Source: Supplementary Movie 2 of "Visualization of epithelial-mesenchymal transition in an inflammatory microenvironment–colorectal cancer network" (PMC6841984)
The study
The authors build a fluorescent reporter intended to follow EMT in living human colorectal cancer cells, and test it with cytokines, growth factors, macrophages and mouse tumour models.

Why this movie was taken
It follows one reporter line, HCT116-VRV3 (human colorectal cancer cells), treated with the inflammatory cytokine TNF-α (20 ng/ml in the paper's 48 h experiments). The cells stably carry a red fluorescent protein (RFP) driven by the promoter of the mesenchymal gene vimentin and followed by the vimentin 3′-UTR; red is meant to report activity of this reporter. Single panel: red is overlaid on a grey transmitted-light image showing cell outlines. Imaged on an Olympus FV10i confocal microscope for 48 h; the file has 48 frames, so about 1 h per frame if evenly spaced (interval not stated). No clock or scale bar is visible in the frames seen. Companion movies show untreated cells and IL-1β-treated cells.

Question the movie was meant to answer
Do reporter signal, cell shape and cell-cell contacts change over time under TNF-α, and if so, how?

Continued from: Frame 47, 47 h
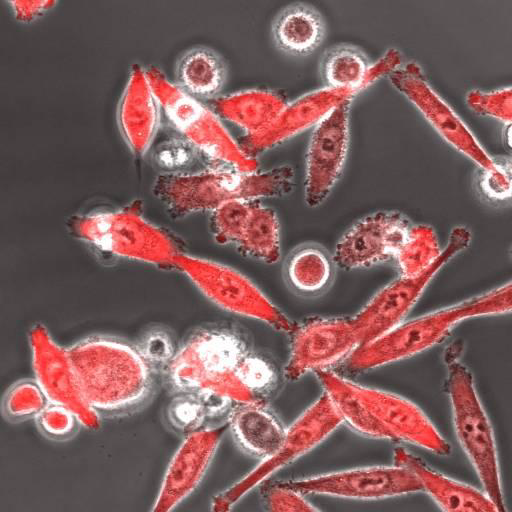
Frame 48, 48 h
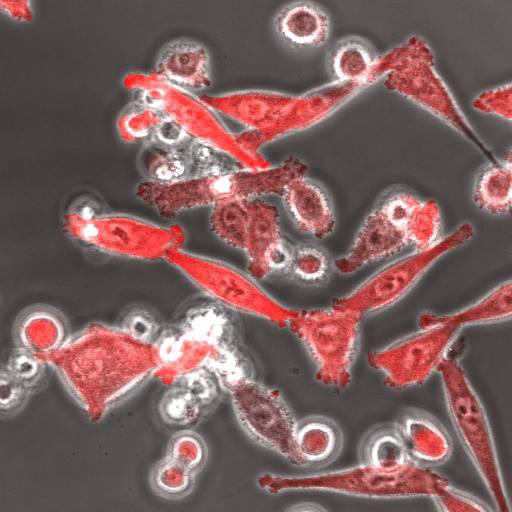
Rounding is now releasing cells from the central hub while survivors spread into the vacated space. The spindle at the lower left went to two touching round bodies within the hour, probably late cytokinesis. The neighbouring RFP-positive spindles were replaced by rounded cells, likely entering or finishing mitosis, though parentage is uncertain. Freed from them, the central cell flattened into a triangle with a broad ruffled foot, keeping only its two upper contacts. The spindle on its right shortened behind a new ruffled edge, while the one at upper right formed a broad front and thin tail, probably actin-driven protrusion with slow rear release.

The large cell flattened undivided for a second time, making repeated transient contraction or failed mitosis likelier than ordinary division. The dark cell below the heap also re-spread, so its 47 h rounding was not death. The central sphere became a smaller ruffled RFP-positive body beside a tiny darker one, so its division remains unproven, and the lens-shaped cell at upper left collapsed to an RFP-positive crescent amid debris, possibly dying.

RFP shows no general rise.

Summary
HCT116 cells balance adhesion against protrusion and contraction, while RFP reports vimentin promoter and 3′-UTR control with a lag. At 0 h a compact island carried weak, unequal RFP. It loosened through division and cell movement by 6 h, produced spindles by 9–12 h and had scattered by 18 h. From about 25 h, spindles repeatedly joined, slid apart and reconnected by narrow contacts. Elongated cells rounded, divided and re-spread within a few hours, so elongation was rebuilt rather than fixed. Probable deaths appeared throughout and became concentrated in debris-rich clusters at 44–48 h.

RFP rose steadily, though few single hours show it. Averaged over the cells, it doubled by 12 h, was about four times its 0 h level by 25–29 h, and five to six times by 37 h. It then levelled off, partly because the brightest cells reach the top of the display range. It rose within lineages despite division: the wedge cell's descendants more than doubled by 14 h, a lower dim spindle rose about fivefold between 12 and 25 h, and a nearly dark lineage about eightfold between 34 and 43 h. Late in the movie even the dimmer spread cells exceed the wedge cell of 0 h.

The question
Yes for this field: under TNF-α all three features changed. Reporter signal rose in nearly every lineage, unevenly and at different times. Compact cells became spindles or acquired ruffled fronts and tails. The island gave way to scattered cells and loose, reversible chains. In lineages that began dim, elongation came hours before RFP rose, as expected if shape responds early and the reporter lags, or if the two are controlled separately. One dim cell elongated and migrated without ever gaining RFP.

The untreated companion field stayed one cohesive epithelial island for 48 h, with only a few weakly RFP-positive cells at the end, and the IL-1β field scattered and brightened much as here. TNF-α is therefore the likely cause of the scattering, elongation and RFP rise, in line with Snail-dependent EMT of TNF-α-treated HCT116 cells (PMC3576347). Limits remain: one field per condition, display settings not stated, and a TNF-α field already brighter than the untreated one at 0 h, so earlier exposure or a different starting clone is possible. Replicate fields, and E-cadherin and vimentin staining, are needed to call this EMT.

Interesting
1. The large cell became a sphere at 40 h and a smooth ovoid at 47 h, and each time flattened undivided. It may be polyploid through failed mitosis, or contracting transiently. Confidence is high for the shape changes, low for the cause. Live DNA and tubulin labelling would distinguish these.

2. Spindles contracting before division left RFP-positive fragments behind (32–33 h). The one shed by the lower spindle stayed close to where it was left, ruffling and without a visible nucleus, until about 44 h, some 11 h later. Adhesion disassembly normally lets margins retract at mitotic entry (PMC9106588); rounding may outpace it in very long cells, producing short-lived cytoplasts. Confidence is good for the origin, low for the mechanism. Paxillin and membrane markers, with mild myosin inhibition, would test this.

3. Late deaths clustered: after the nearly dark cell turned granular at 44 h, neighbours collapsed by 46 h. Dying cells might sensitise neighbours, or related cells might share TNF-α susceptibility. The two long-followed cells that never gained RFP both probably died (30–31 h and 44 h), so failure to switch on the reporter may mark unhealthy cells, though two cells prove nothing. A caspase-3 reporter with lineage tracking, with and without TNF-α or caspase inhibition, would separate these.

